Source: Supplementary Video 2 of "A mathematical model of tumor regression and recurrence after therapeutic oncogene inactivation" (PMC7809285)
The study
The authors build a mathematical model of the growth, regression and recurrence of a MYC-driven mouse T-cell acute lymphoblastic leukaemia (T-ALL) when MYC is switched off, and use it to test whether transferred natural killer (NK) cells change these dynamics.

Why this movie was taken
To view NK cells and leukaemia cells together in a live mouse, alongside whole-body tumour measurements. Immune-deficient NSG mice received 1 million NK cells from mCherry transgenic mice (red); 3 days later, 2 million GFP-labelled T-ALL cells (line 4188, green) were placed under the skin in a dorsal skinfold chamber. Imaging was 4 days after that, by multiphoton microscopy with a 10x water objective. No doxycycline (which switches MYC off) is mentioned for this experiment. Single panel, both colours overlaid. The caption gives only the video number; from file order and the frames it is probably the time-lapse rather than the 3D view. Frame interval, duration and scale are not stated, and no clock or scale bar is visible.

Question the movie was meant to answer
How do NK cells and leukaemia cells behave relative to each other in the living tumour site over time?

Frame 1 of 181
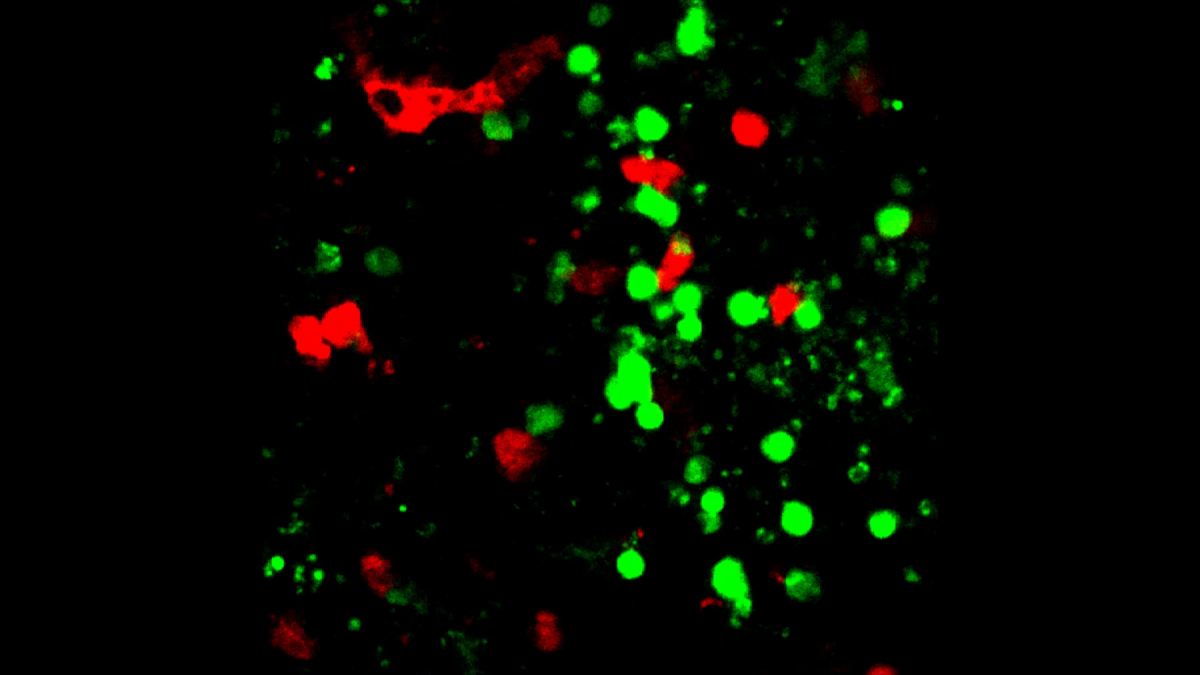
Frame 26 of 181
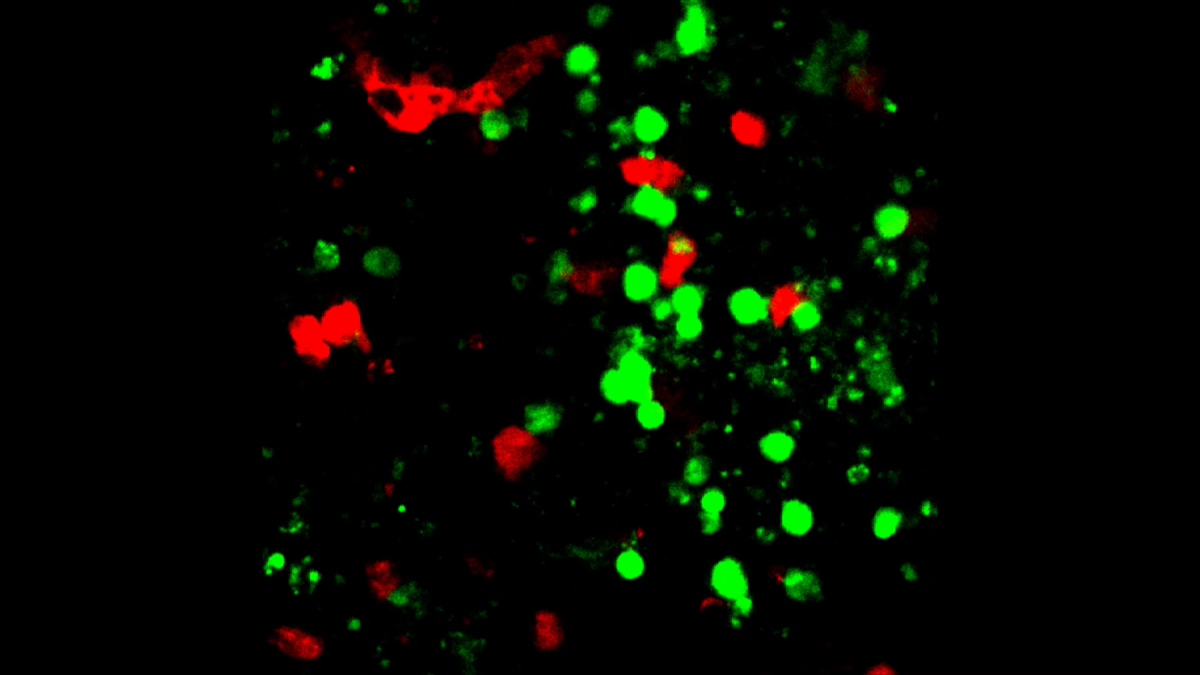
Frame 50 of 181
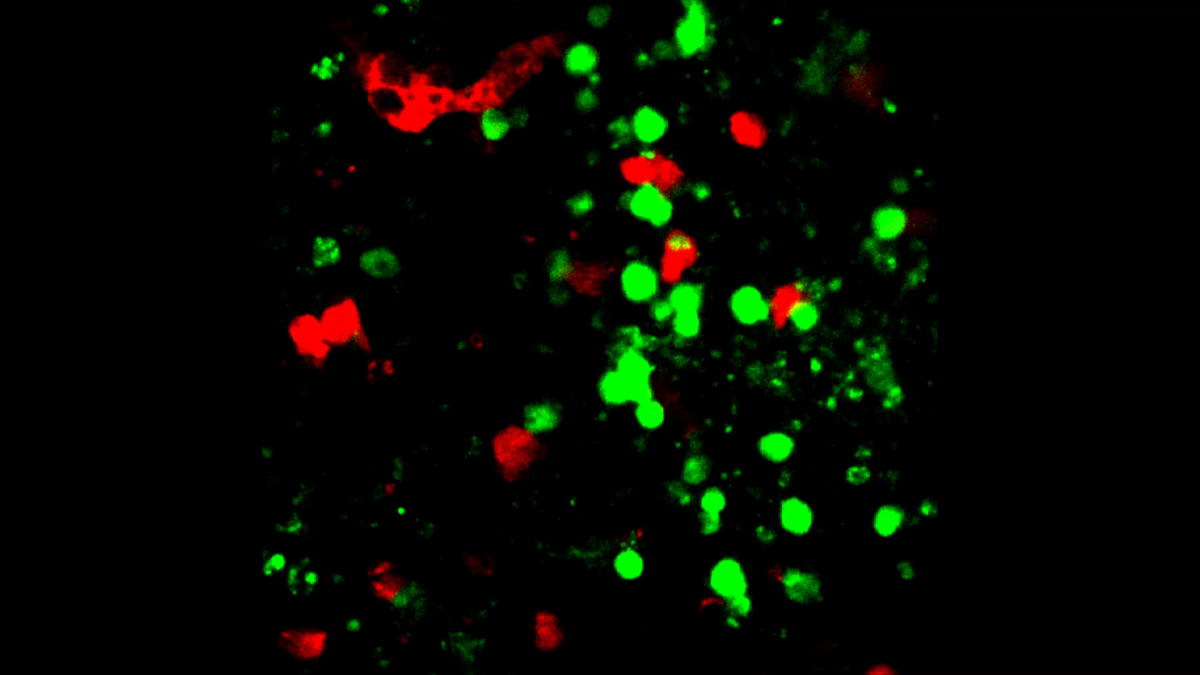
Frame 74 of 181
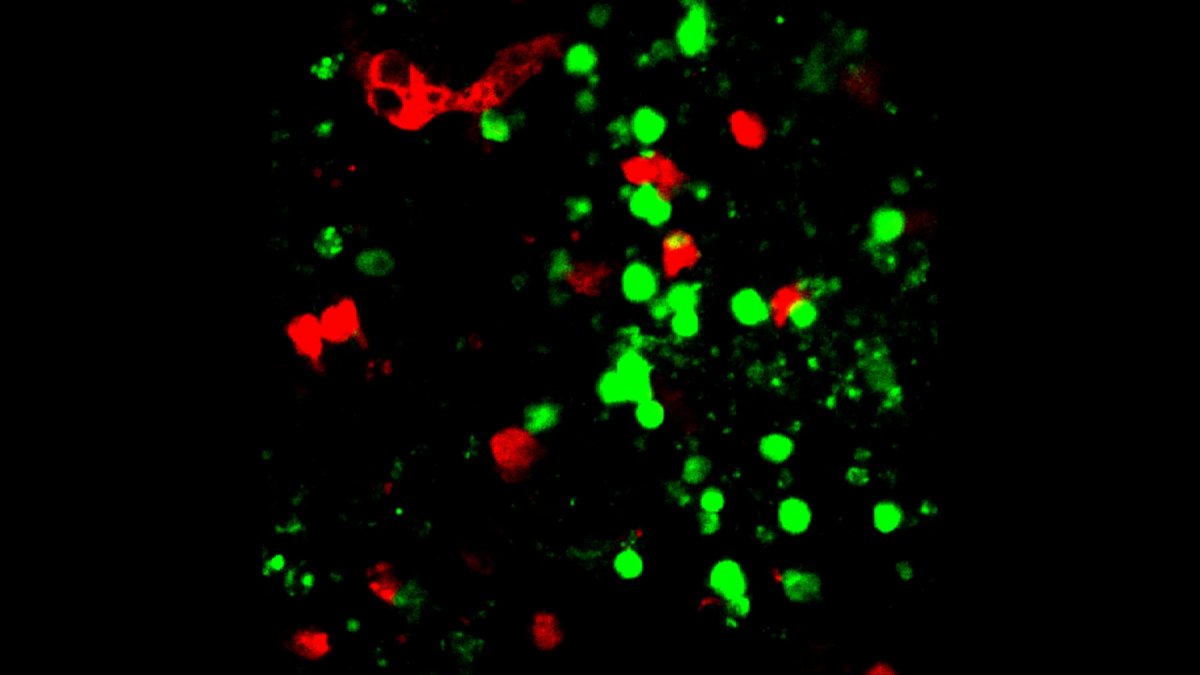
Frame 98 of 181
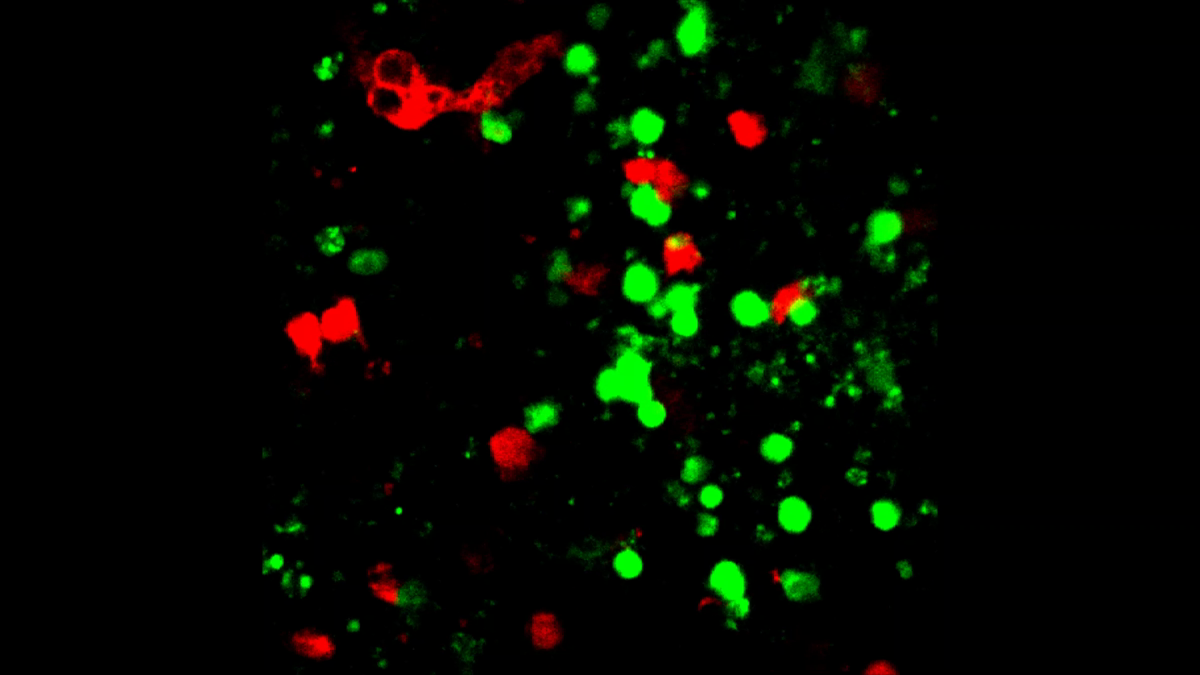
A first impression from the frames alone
A GFP patch crosses an mCherry cell and comes out at its edge instead of staying as cargo. Seen: the patch starts near the middle of one pole, moves toward one flank through about frame 121, then between frames 124 and 129 projects past the mCherry border, where a GFP knob remains to the end. Over the same time the cell changes from elongated to a cornered body with a new tip at its opposite end. Established knowledge: sealed phagosomes normally stay inside the cell outline, and NK cells can acquire target membrane by trogocytosis. Inference: the cell is probably sliding over or under a tumour remnant, or holding one on its surface. Release of internal material is less likely but possible. If so, two-colour overlap in such movies overstates uptake by NK cells.

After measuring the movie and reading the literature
Leukaemia fragment slips out of a red cell's outline
In one red immune cell, a green leukaemia fragment that looked swallowed moved out past the cell's edge within about two image intervals, so in this one case red-green overlap was not lasting uptake; whether it was ever inside cannot be told.

The deciding test, depth, cannot be made: there are no z-sections and no pH-sensitive label. What follows is one exit, in one cell, in one field.

The observation is real. The movie holds 31 distinct images, each repeated. For 15 of them (U6-U20) at least 98% of the green patch lies inside the red outline; then 17% and 54% lie outside at the next two. Its area and brightness barely change, so one object moved. It moved 7.2 pixels while the cell centre moved 1.7 and 22 of 22 other green objects moved at most 2.5. It stays in contact and partly moves back.

What the patch was doing before is less clear, and two measurements went against my first reading. Through U20 it moved only 2.8-4.0 pixels net, no more than free debris, while the cell centre moved 12.9. That fits a cell sliding over or under a remnant, as the first reader proposed. And although red under the patch is only 62-82% of equally deep pixels and recovers on exit, the rest of that pole is dim too (82-95%) and other overlaps, including one with a knob mostly outside the cell, reach 70%. A pocket around the fragment is therefore possible, not shown.

Supplementary Video 1 shows the same cell slightly earlier, with a green knob riding mostly outside its tip. If that knob is the later patch, which the gap between movies prevents proving, the fragment began outside. A second green body seems to be left behind too, also inferred.

I favour a fragment lying against the cell surface, perhaps in an open fold, displaced after the cell rounded (about 50%), over plain overlap in depth (30%) and true engulfment with expulsion (15%). 'Sliding' alone does not explain the final jump of the fragment itself. That the cell is an NK cell is the authors' label; it was not tested here.

The paper arrows this cell in Figure 5j as attacking. Its last panel, 1140 s, shows the patch still inside and matches images just before the exit. The text and the whole supplement do not mention the exit.

The kind of event is known: cultured macrophages suddenly release part-engulfed soft beads, and open cups can pass for uptake in 2D (PMC8585483). What is left is a single example in a living mouse. It illustrates a caution for this cell; it cannot say how often overlap misleads.

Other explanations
1. Overlap in depth: the cell moves over or under a remnant it does not hold (about 30%). For: patch motion in U1-U20 is like free debris (2.8-4.0 px; 22 controls, median about 4) while the cell centroid moved 12.9 px; single view, 10x objective, no z. Against: at exit the patch jumps 7.2 px, the cell 1.7 px and 22 of 22 controls at most 2.5 px, so something pushed it; it stays in contact to the end. A remnant shoved by the cell edge would fit both.

2. True engulfment, then expulsion (about 15%). For: at most 2% outside in U6-U20, red rim, dim red, sudden exit. Against: no obvious GFP loss (32-44k throughout); continued contact; red deficit not specific.

3. Membrane acquisition (trogocytosis) (about 2%). Against: a compact 240-300 px lump that moves out, not membrane spread on the cell.

4. Artefact (about 3%). Drift under 0.5 px at the step, other objects still, new position kept for 9 distinct images. Repeated frames only coarsen timing.

Separate, untested: that this red cell is an NK cell. A vacuolated, branched red cell in the field looks myeloid (inference from shape); donor cells were magnetically selected from CAG-mCherry mice.

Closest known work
PMC8585483 (opened) is the nearest. Lattice light-sheet imaging of RAW macrophages with antibody-coated soft beads: about 24% of events were 'popping', a sudden release (sometimes sudden completion) of a part-engulfed target, and late incomplete cups 'may be mistaken for fully internalized particles' in 2D. Same: sudden displacement of a soft target that looked taken in, and the 2D warning. Differs: in vitro, beads, known macrophages, 3D data. Left as new: one example in a living mouse tumour site, with a leukaemia fragment and a transferred mCherry cell, mechanism untested.

PMC8849286 (opened): intravital NK-tumour contacts in lung, killing read by Ca2+ and caspase sensors. The passages I read report no carried or released fragment.

PMC10427869 (opened): NK cells acquire tumour antigens by trogocytosis; flow cytometry of surface antigen, not a lump that leaves.

PMC13295431 (abstract only): attached and internalised particles are hard to tell apart, hence a pH-sensitive assay; trout leukocytes.

PMC3430864 (abstract only): non-lytic expulsion of Candida from macrophages; different cargo.

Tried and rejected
Fragment carried by the cell through U1-U20: not supported. In y, patch and cell correlate (r = 0.96) but the patch moved only 2.6 px while the cell centroid moved 9.0; in x they go opposite ways (r = -0.77). Net motion is like free debris.

Red-poor pocket specific to the fragment: not supported. The green-free cap is dim too and other overlaps give 0.70-1.03. What remains is that red rose on exit.

Remnant stationary throughout: rejected for the exit step only. An 8.1 px outlier in the first control list was the patch itself.

Drift or splice inside Video 2: rejected.

Video 1 as an independent repeat: rejected; same field earlier, with a jump between movies (image difference 3.25 against 0.7-1.0).

Rate of uptake-then-exit: not estimated; about three red cells overlap GFP appreciably and I followed one.

